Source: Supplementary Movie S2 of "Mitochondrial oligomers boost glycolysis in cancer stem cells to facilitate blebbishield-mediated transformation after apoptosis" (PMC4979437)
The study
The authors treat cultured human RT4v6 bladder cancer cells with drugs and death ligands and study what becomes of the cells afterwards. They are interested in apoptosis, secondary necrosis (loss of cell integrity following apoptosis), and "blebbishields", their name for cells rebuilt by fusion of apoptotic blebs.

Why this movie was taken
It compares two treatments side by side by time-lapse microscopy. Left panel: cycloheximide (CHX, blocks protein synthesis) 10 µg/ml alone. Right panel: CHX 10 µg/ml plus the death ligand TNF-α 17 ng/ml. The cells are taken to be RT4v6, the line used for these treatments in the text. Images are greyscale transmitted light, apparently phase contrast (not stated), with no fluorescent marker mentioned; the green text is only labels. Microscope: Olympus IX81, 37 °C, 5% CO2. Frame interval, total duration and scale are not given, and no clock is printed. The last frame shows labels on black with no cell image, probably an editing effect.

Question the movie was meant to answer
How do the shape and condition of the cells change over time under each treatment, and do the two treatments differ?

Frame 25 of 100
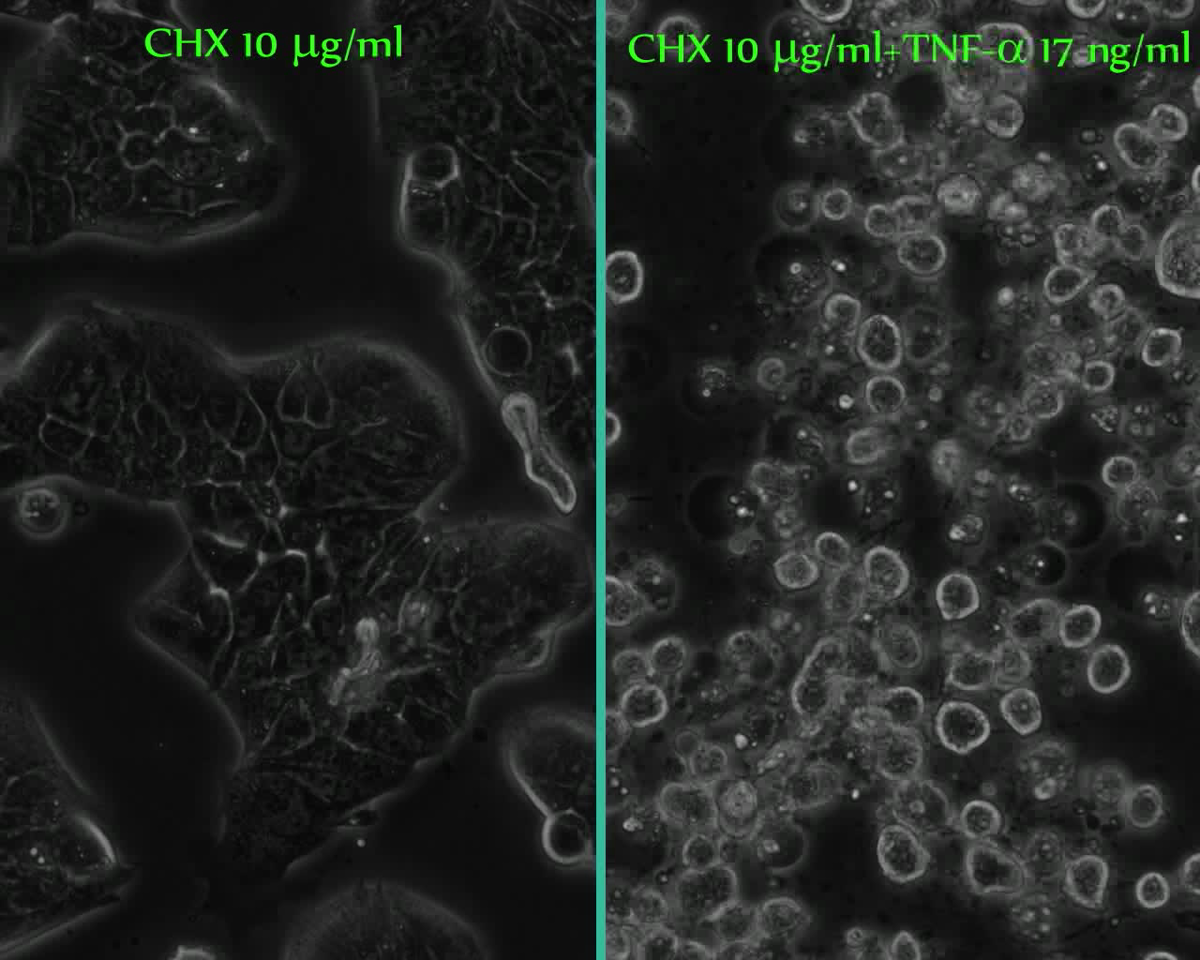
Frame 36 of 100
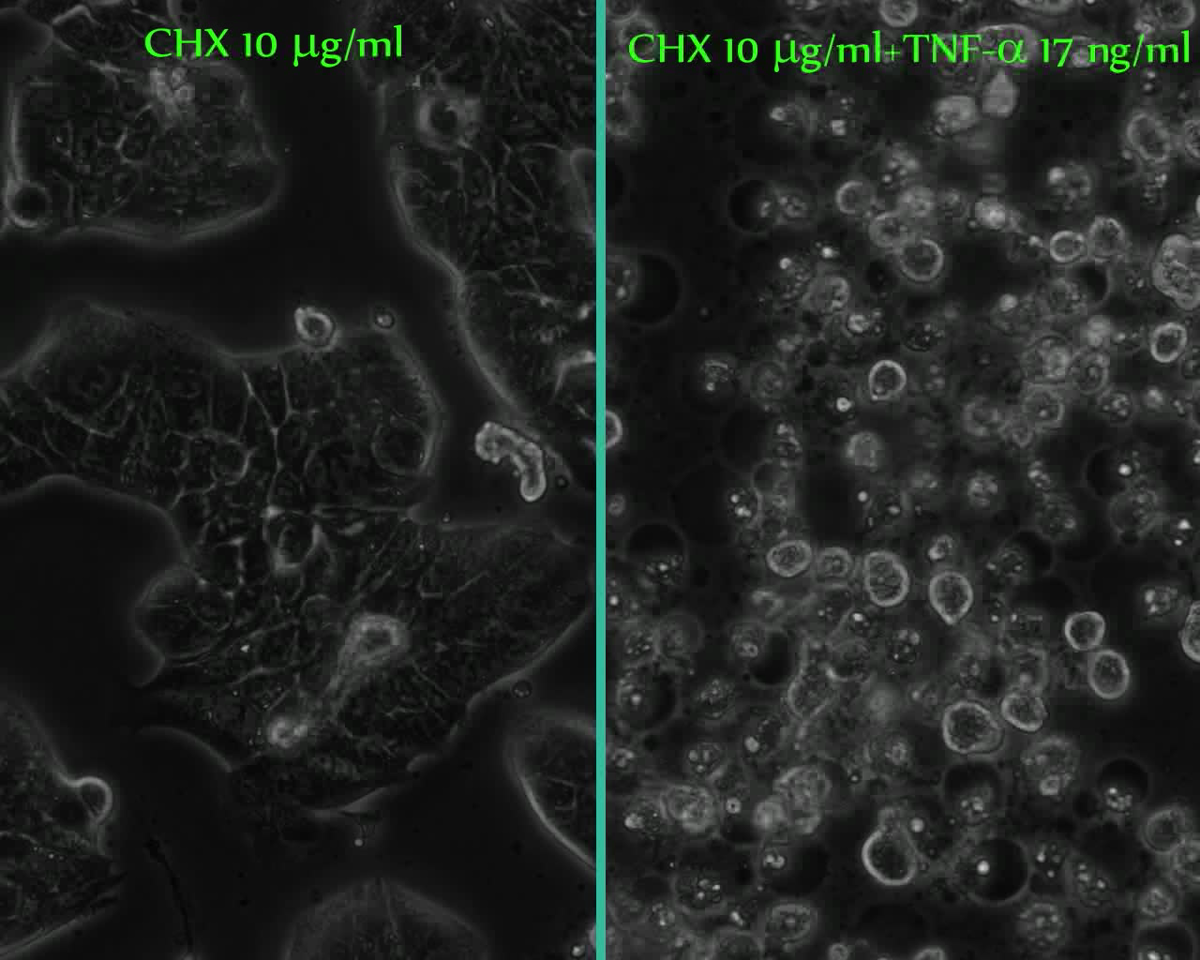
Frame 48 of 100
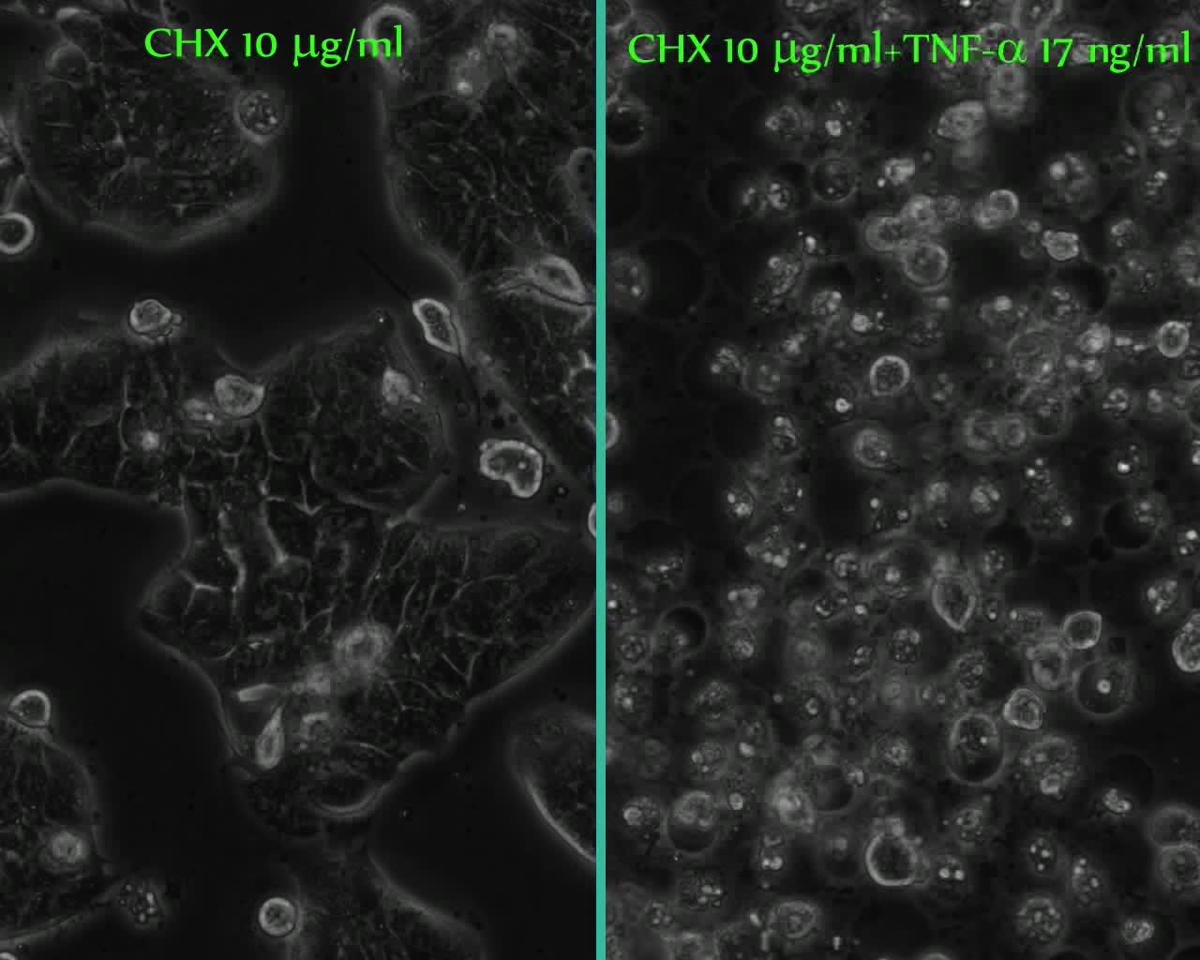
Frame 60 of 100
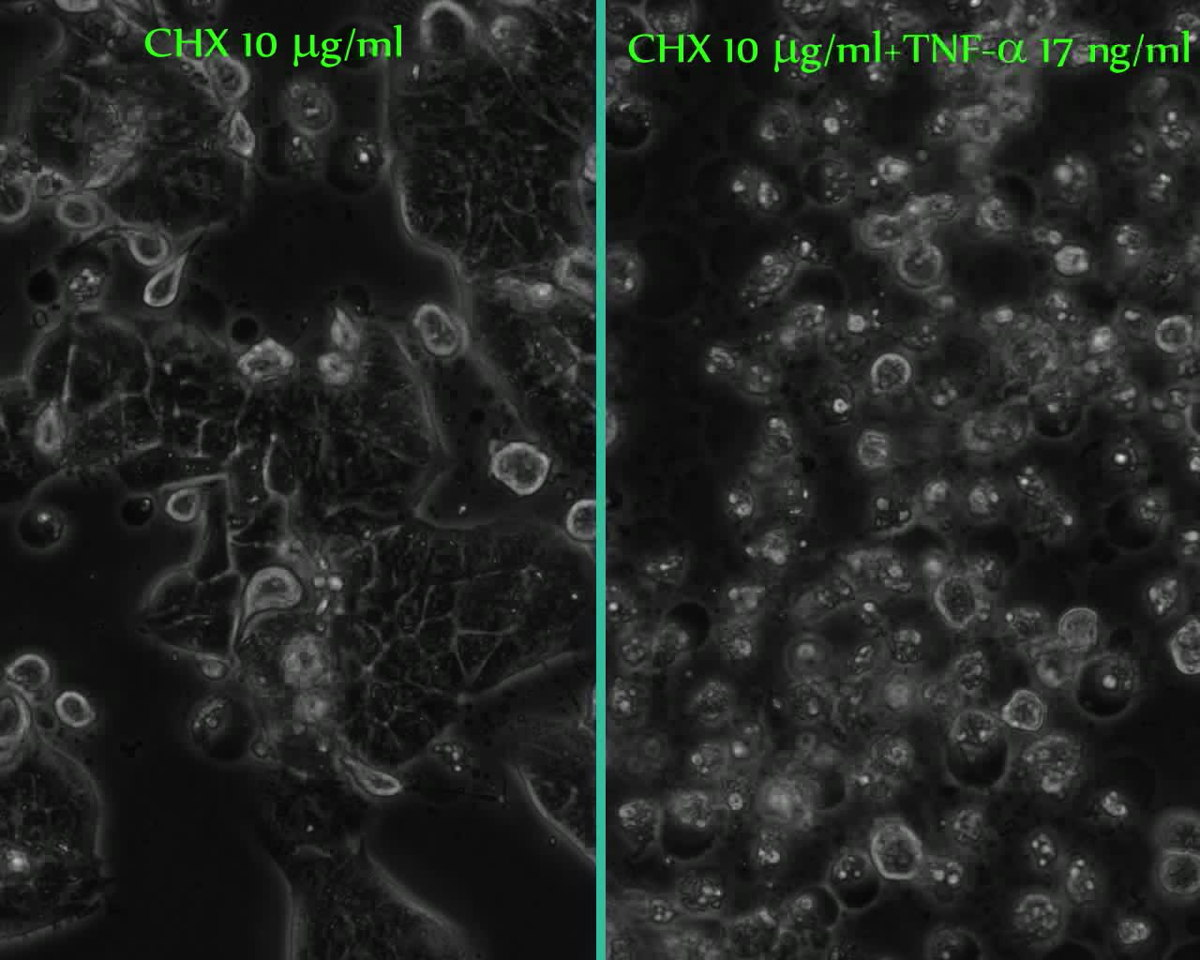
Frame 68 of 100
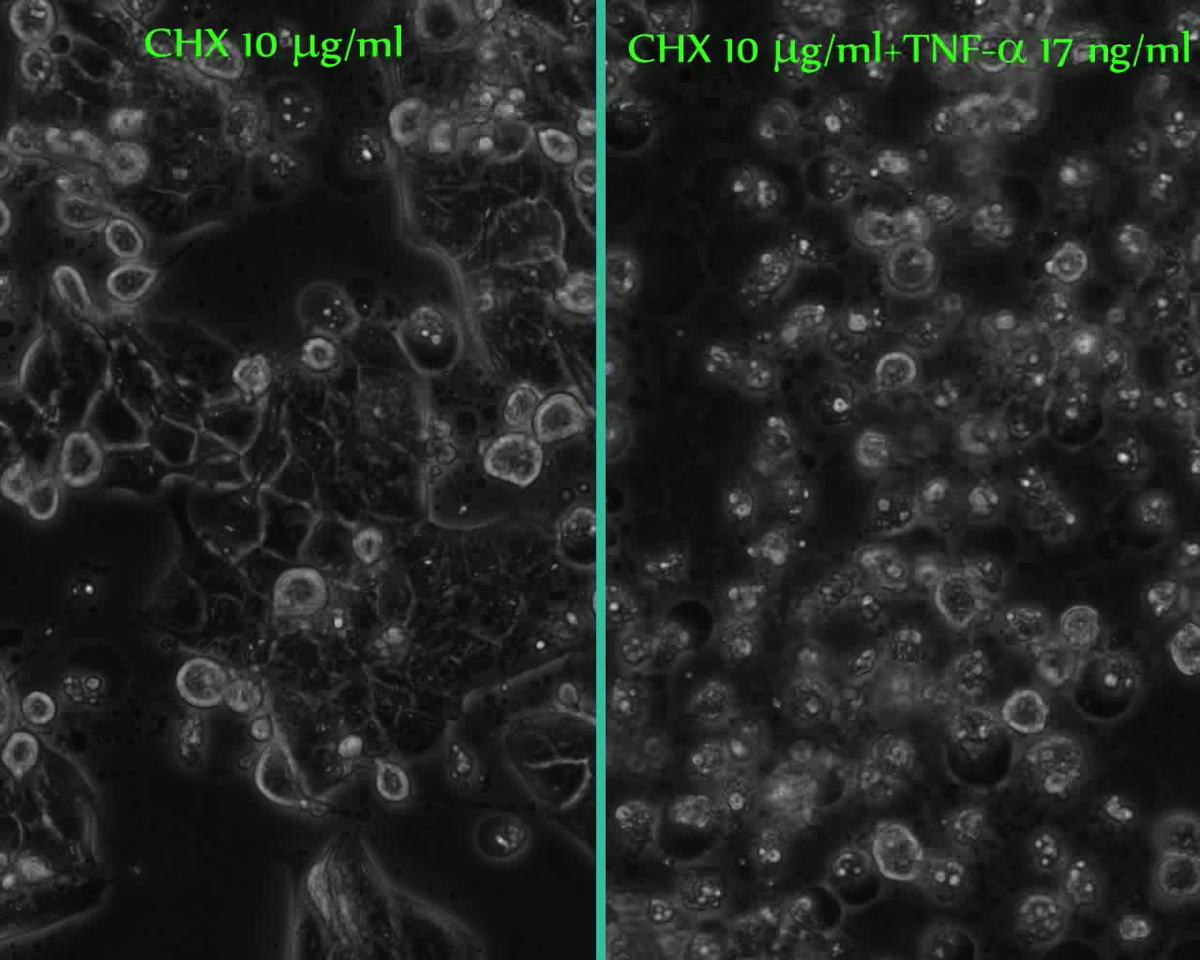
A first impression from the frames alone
One of the first blebbed bodies stays rim-bright for almost the whole movie while later ones leak. Seen: the body blebs at about frame 17, is a smooth dumbbell by 20, bends and compacts (36-48), fills out to a polygon by about 53, and keeps a sharp rim to 96. Bodies that round up much later around it pale within a few frames. Inference: its membrane and volume control last unusually long, so time since blebbing does not set rupture time. It is the closest candidate for a blebbishield in this panel, but it never respreads. A cell stuck after partial caspase activation, or a fused body made of several cells, would also fit.

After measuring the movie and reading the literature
One early dying cell outlasts its later neighbours
One bladder cancer cell that blebbed early under cycloheximide pulled itself into a smooth, bright-edged body and still looked sealed when the film ended, although several neighbours that rounded up later had burst; the paper's own counts already show that many such cells have not burst by 24 hours.

What cannot be tested comes first: no dye, reporter or nuclear stain exists, so 'intact' means a closed phase-bright rim, and no cause can be assigned.

When a cell dies by apoptosis with nothing to eat it, it blebs, rounds up, and later leaks (secondary necrosis). The first reader noticed a body under cycloheximide alone that blebbed early yet never seemed to leak. The pixels bear this out for that one body. Its edge is quiet to frame 16, blebs at 17-18, is a smooth dumbbell by 19, folds into a kidney, closes at 50-52 and stays sharply outlined to 96, with no exchange of one body for another. Its rim score is flat (118 at frame 50, 115 at 96) while three neighbours that rounded up later became pale ghosts after about 8, 16 and 20 frames.

Counting narrows the claim. Of seven early bodies in that panel whose fate could be followed, two were intact at the end (the target and one formed near frame 46) and five leaked by about frame 66; some four others could not be followed. About three later bodies also seem to persist for 36-40 frames. In the TNF panel, driven into secondary necrosis, two hand-checked bodies last from about frames 12-26 to 96. So time since blebbing alone does not set when a body leaks, but 'unusually long' holds only against the leaking neighbours. 'Fills out' is also wrong: the body mostly compacts.

The simplest account is a broad spread of leak times with this body in the tail. A blebbishield is possible but it never respreads and is late on nearly as still as the persistent TNF bodies. Two-cell fusion is possible, since the bleb mass touches the border and the body is large. A stiff refractile corpse cannot be excluded.

The source already covers most of this. Fig 5k plots post-pyknotic cells at 24 h with roughly 45% not secondarily necrotic under cycloheximide and a few percent with TNF added (my reading of the bars). Fig 2d shows intact and leaked bodies together. What it does not give, in the text passages and seven figures seen, is the history of a single body; supplementary figures were not supplied. Variable delay to lysis is known elsewhere. What remains is one individual history of a known kind, worth a dye-based survival curve but not a surprise.

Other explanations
1. Blebbishield with active survival (about 8%, overlapping with 3). For: blebs give way to a smooth contour in one frame, then about 35 frames of reshaping; CHX-alone blebbishields form spheres. Against: no respreading, no fusion seen after f19, nearly static late. The sphere assay is bulk, without treatment in the sphere phase, so it does not bear on this body.
2. Dead but refractile corpse (about 8%). For: late stillness. Against: shape change until about f55. Stillness cannot separate dead from quiescent.
3. Fused multi-cell body (about 8%). For: large lumen, two lobes, bleb mass cut by the border. Against: only one blebbing cell seen; TNF bodies reach similar size (95th percentile 1,080 px). Nuclei cannot be counted.
4. Replacement of one body by another (under 2%): excluded by a check, 16 frames.
5. Focus or display artefact (under 2%): neighbours in the same crop and frames do pale.

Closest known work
PMC4979437 (source; text passages and all seven figures opened): nearest. Same cells and drugs; Fig 5k gives the fraction not secondarily necrotic at 24 h. Left as new: only the age and shape history of one such body, and that bodies rounded up later leaked before it.
PMC4876976 (passages opened): blebbishields built from apoptotic bodies that reattach and fuse; differs as no reattachment is seen here.
PMC8720079 (passages opened): without GSDME, L929 cells stay longer in the sublytic phase; different stimulus, with dyes.
PMC9043813 (passages opened): single NALM6 targets followed from apoptosis to secondary necrosis, induced in many targets; nearest in design, different killing agent.
PMC13631255 (passages opened): calcium/ATG9A repair delays secondary necrosis; candidate mechanism only.
PMC5655817, PMC6170572 (anastasis; search openings only): recovery after apoptosis; no recovery seen here.

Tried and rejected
Threshold tracking lost the dumbbell lumen and merged neighbours at f77-85; those rows were dropped. Automatic ring tracking fragmented tracks, splitting the target (longest CHX tracks 32-34 frames), so its lifetimes are not used. Site occupancy for TNF survivors was ambiguous for most sites; only two checked by eye are claimed. Earlier text gave (436,327) an intact phase of 25 frames; it still looks granular at f40, so about 20. Late stillness rejected as proof of life or death. One search returned mostly bacterial work.

